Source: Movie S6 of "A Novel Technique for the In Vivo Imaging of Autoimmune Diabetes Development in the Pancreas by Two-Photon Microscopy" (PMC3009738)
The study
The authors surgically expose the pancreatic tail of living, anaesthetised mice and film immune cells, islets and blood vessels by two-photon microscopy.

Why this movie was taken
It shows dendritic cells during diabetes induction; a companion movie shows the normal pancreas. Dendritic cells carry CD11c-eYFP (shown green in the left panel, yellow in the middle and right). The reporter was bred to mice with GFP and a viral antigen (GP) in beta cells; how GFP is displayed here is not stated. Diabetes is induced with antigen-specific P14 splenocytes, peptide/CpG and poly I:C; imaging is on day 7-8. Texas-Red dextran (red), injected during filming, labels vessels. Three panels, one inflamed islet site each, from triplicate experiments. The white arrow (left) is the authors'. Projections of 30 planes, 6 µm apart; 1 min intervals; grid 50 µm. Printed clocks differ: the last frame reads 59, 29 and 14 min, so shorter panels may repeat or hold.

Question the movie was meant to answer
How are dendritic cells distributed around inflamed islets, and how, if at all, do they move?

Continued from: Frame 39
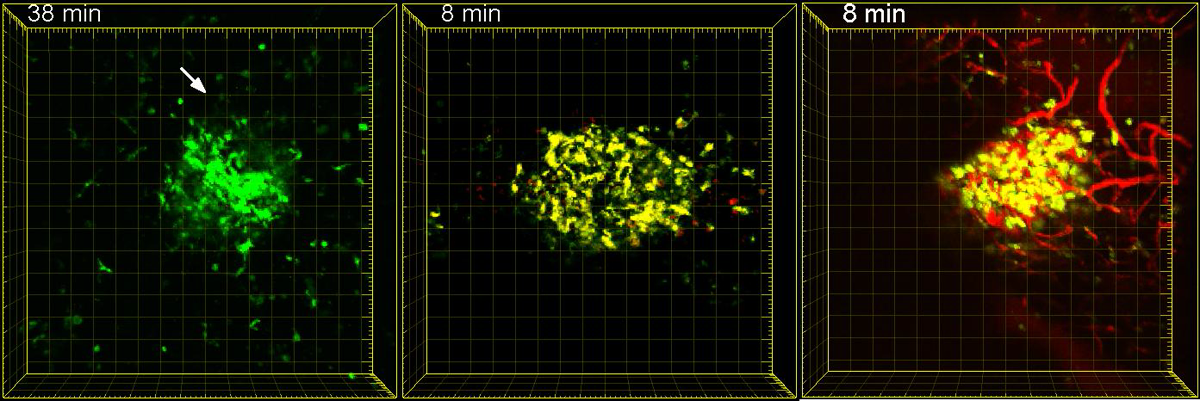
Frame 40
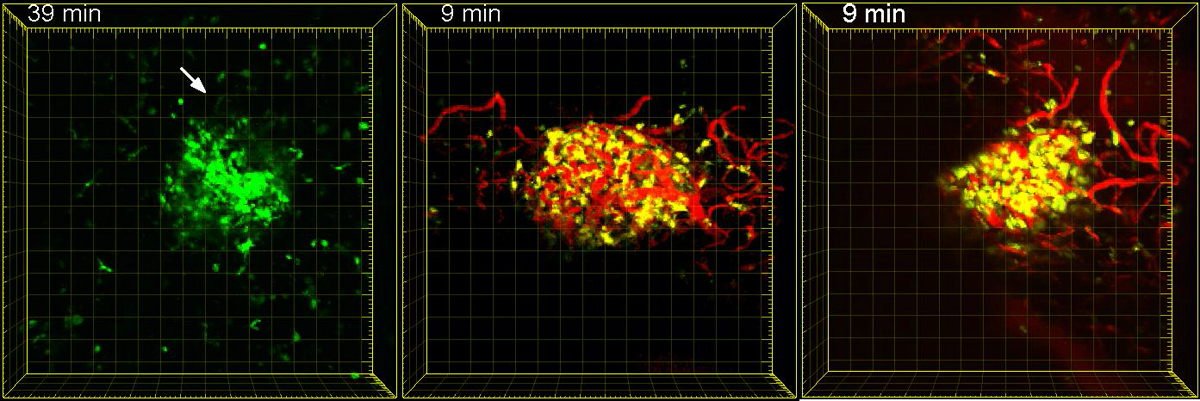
The dendritic cells of the left islet, still the only new recording, stay anchored over this minute. Their CD11c-eYFP core and the outlying cells above and below keep their arrangement. Near the arrow, the small dim body brightens and shifts only a few micrometres, too little to count as crawling.

The middle islet's sudden filling is its dextran injection replayed, not restored flow or a second dose. Seeing it again refines how its cells relate to the vessels: the outlying cells and those at the islet's edge shift together by roughly 10 µm as the tracer arrives, so this is tissue movement, perhaps a disturbance from the injection, rather than a response of the cells to blood flow. Several of these cells then lie along exocrine loops or at the trunk's outer end, fitting perivascular residence, although projection could superimpose them. Some CD11c-eYFP areas in the core look dimmer or redder, probably because bright vessels overlap them, so this is not cell loss. The right site is also replaying its post-injection minutes.

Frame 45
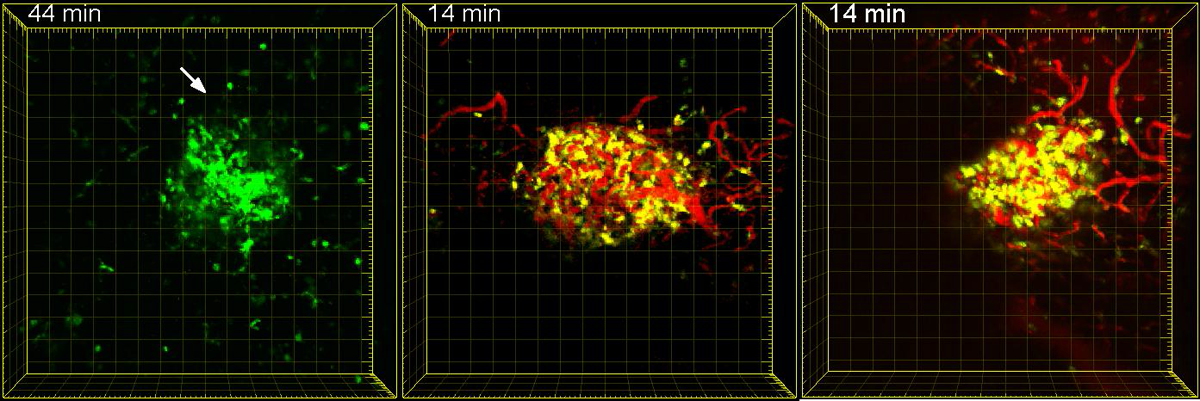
Another dendritic cell becomes mobile near the arrow at the left islet. The dim CD11c-eYFP body there brightens and moves about 25-30 µm over roughly four scans, then halts well short of the upper margin. Its path is continuous but slants across the direct route to the islet, and it stops in almost the same place where the first migrant was seen resting before it set off. It could be the earlier follower returning or a new cell. Repeated use of one small area suggests a preferred site, such as a vessel exit or tissue gap, but no vessel is labelled here.

The core and most outlying cells keep their places, so movement is confined to a few individuals at the periphery. Such cells may be less tightly held by contacts than those packed in the islet, though this movie does not test adhesion.

The middle and right sites are replaying minutes after their dextran injections. The middle crawler, that islet's gradual dimming and the right islet's sideways drift are therefore the events already described.

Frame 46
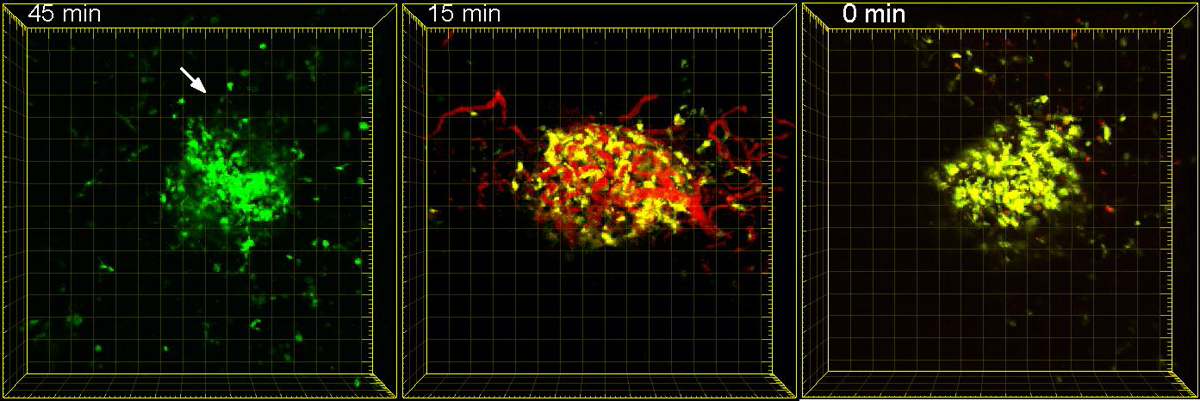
The left islet's dendritic cells stay settled over this minute. The core and outlying cells keep their arrangement, and the small body near the arrow shows no clear step toward the islet, so it adds no support for directed recruitment. The middle islet is replaying the persistence of dextran in its vessels.

The right site has restarted before its dextran injection, so its emptied vessels again do not mean lost flow. Comparing its 14 and 0 min states a second time adds some detail. The elongated perivascular cell, its rounded neighbour and a cell by the vessel above the islet keep their mutual spacing to within roughly 4-8 µm while the tissue drifts by about 35 µm. Within the islet, two broad dextran patches match places with few CD11c-eYFP cells before filling. This suggests the dendritic cells are packed around existing vessels, although projection limits that reading and local leakage is not excluded.

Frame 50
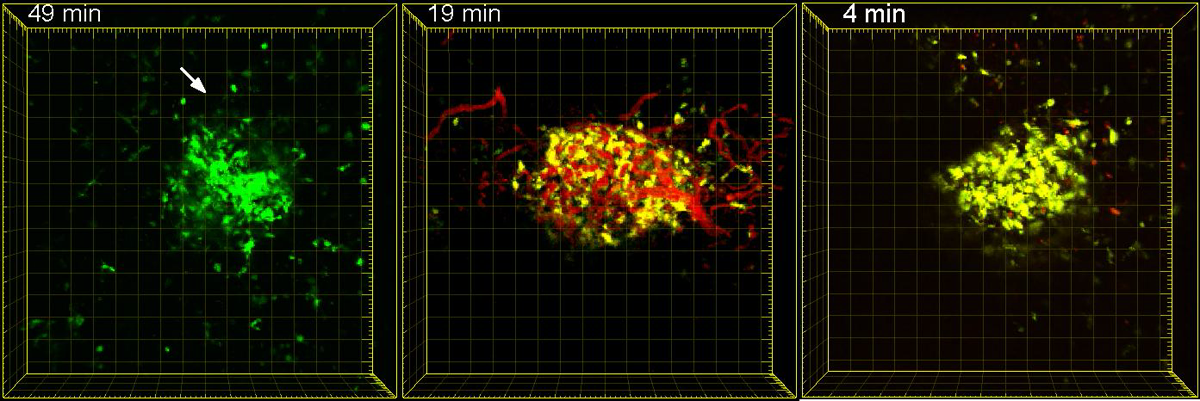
The dendritic cells of the left islet, still the only site with new footage, remain anchored over these four minutes. The CD11c-eYFP core and the outlying cells keep their arrangement, and patches within the core and along the upper margin change brightness without any body travelling in or out. Near the arrow, the compact body stays within about 10 µm of where it halted. Its pause resembles the rest the first migrant took there before crawling in, so mobile cells at this site seem to alternate between stops and runs.

The middle site replays dextran persisting in its vessels, and the right site replays its pre-injection minutes. Watching the right site again helps with the cell at its upper edge: its outline broadens and then compacts, while the elongated cell outside the islet keeps its shape as both drift by roughly 10-15 µm with the red spots. That favours local remodelling of processes over crawling, though a change in depth could still alter one cell's outline.

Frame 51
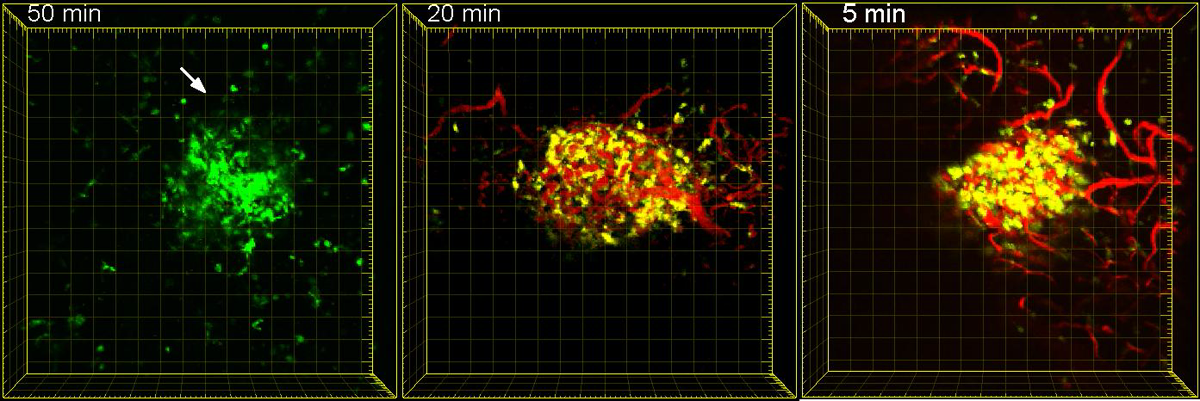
The dendritic cells of the left islet, the only site with new footage, stay settled over this minute. The CD11c-eYFP core and outlying cells keep their arrangement, and the compact body near the arrow remains paused, so no further cell is approaching the islet there now.

The right islet's sudden filling is its dextran injection replayed. Seen again, it shows that the elongated perivascular cell, its rounded neighbour and the cell above the islet keep their positions to within about 5 µm as the tracer arrives. The roughly 10 µm shift at the middle islet's injection is therefore not a consistent effect of injection and was probably local tissue movement. The cell above the islet borders a vessel running to the islet's edge, while other outlying cells lie well clear of any filled vessel, so perivascular residence probably applies to only some of them. The middle site is replaying continued dextran retention.

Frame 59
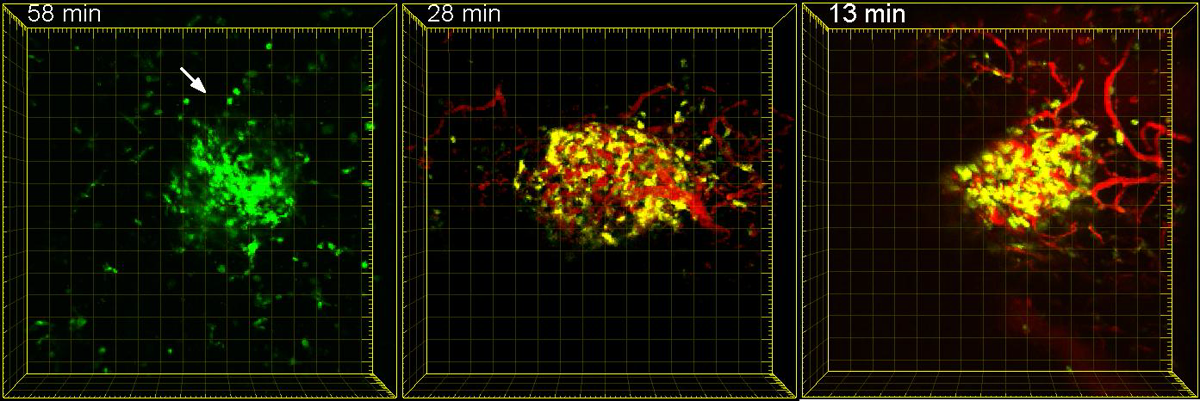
Dendritic cells become mobile again around the left islet, while its core and most outlying cells stay anchored. Near the arrow, a new CD11c-eYFP body appears from about 51 min beyond the paused one, moves up to it, and the two merge in projection for about three minutes. They then part, one staying near the meeting place and the other heading toward the islet at about 10 µm per minute. Which cell leaves cannot be told, so this may be a passing contact or a simple overlap at different depths.

On another flank, a rounded body appears in empty tissue at about 55 min and covers about 25 µm toward the islet in three minutes. At the lower margin, an elongated body edges outward by about 20 µm. Mobility is thus not limited to one spot, but net growth of the aggregate is not evident.

The middle site replays dextran retention in its vessels. At the right site, replayed, the upper arching vessel drops out within the same few scans in which lower vessels fade and the diffuse band appears, while the vessels beside the islet stay bright. One shift in imaged depth would explain all three better than separate clearance and leakage, although local flow changes remain possible.

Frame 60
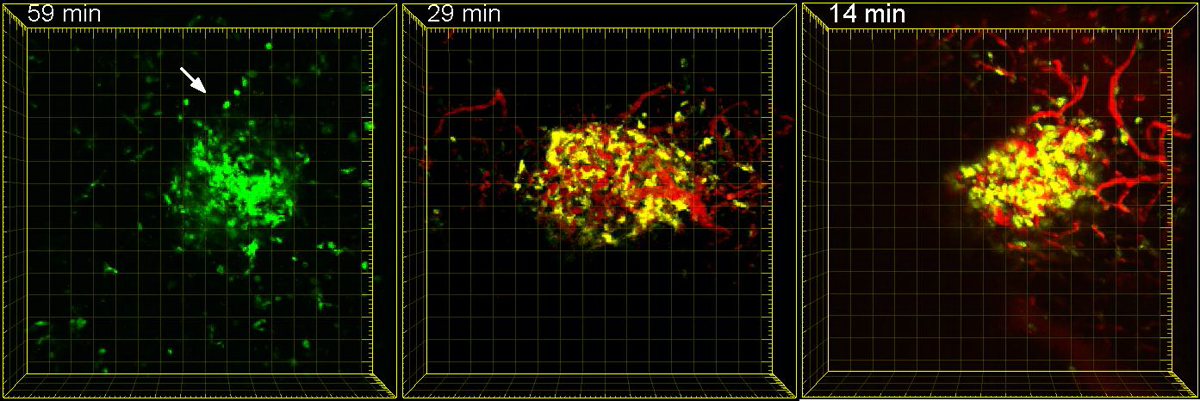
The left islet's dendritic cells end the recording as a settled population with a few active crawlers. Near the arrow, the body that left its neighbour moves about 10 µm closer to the islet while that neighbour and the core barely move, continuing its earlier run, and a third compact body brightens farther out on the same line. On the other flank, the rounded crawler shifts another 10 µm. Several cells following one route support a shared path toward the islet, though none of these latest ones reaches it before filming ends.

The middle site replays dextran retention. At the right site, also replayed, the islet, vessels and perivascular cells again shift together by about 10 µm, which is tissue drift.

Across all three sites, dendritic cells are densely packed among perfused vessels where dextran shows them, and most stay put for 14 to 59 minutes. Individual crawlers are seen at the left and middle sites, at about 10 µm per minute, and one is followed to the left islet's edge. Most of the build-up probably arrived or multiplied before filming, and these cells may now be presenting antigen locally, but neither that nor contact with T cells is shown here.

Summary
In these inflamed islets, a dense, mostly stationary dendritic cell population sits among perfused vessels while immunity targets GP-expressing beta cells, and a few individual cells crawl through the surrounding tissue. CD11c-eYFP aggregates roughly 200-350 µm across are present at all three sites from 0 min, so most of the build-up preceded filming. Texas-Red dextran fills the right site's vessels at 5 min and the middle site's at 9 min, each within one scan. It runs between the dendritic cells and remains largely in the vessels to 14 and 29 min, when these recordings end and replay. Only the left site provides new footage to 59 min. There, core and most outlying cells drift together by roughly 25-40 µm, mainly tissue movement. One compact cell crawls 90-100 µm to the left islet's upper margin between about 24 and 34 min, and others follow the same route partway. At the middle site a cell travels about 150 µm between 9 and 23 min, partly alongside a vessel, then stops. Lasting residence would suit antigen presentation to the transferred P14 T cells, which are known to recognise GP, but T cells, contact and beta-cell killing are not visible.

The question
The movie answers both parts. Dendritic cells concentrate in and at the edges of inflamed islets, with sparse cells in surrounding tissue (0 min, all panels). Some lie beside vessels (14 min, middle and right). Most do not travel; neighbours remain matchable at the left site from 0 to 59 min and at the middle from 0 to 29 min, and some outlines change, perhaps by probing. A few peripheral cells do migrate, at about 10 µm per minute: one into the left islet's margin (24-34 min), another partway toward it (57-59 min), and one along and then away from a vessel at the middle site (9-23 min). No crawler is evident in the right site's 15 minutes. In the companion movie of normal pancreas, dendritic cells are sparse and show no particular association with the islets, so the massing here goes with disease induction. Crawling does not, since at least one cell there also travels, at about 20 µm per minute. Projection, crowding and one-minute sampling could hide movement inside the cores.

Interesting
1. Successive cells near the left islet appear in one small area and move along a similar line toward it (19-34 and 51-59 min). An unlabelled vessel exit or a tissue track could explain this. I am confident in the movement, but the source is a guess. Labelled vessels and collagen imaging, then chemokine-receptor or integrin blockade, could test it.

2. Mobile cells are small and compact, unlike many irregular residents, and alternate runs with rests. They could be newly arrived monocyte-derived cells, or even T cells: antigen with poly I:C raises CD11c on some CD8 T cells (PMC5020536), though this reporter may not follow that. Confidence in their identity is low. Subset markers and photoconversion could test it.

3. Dextran makes no spreading halo for about 20 min at the middle islet, although its signal in the islet channels falls by about half and in other vessels by less. Falling blood tracer, bleaching or a depth shift would explain this better than gross leakage, so inflammation need not make islet vessels leaky. Confidence is moderate: tracer size is not given, and faint leakage would fall below the display floor. Tracers of several sizes in normal and inflamed islets could test it.

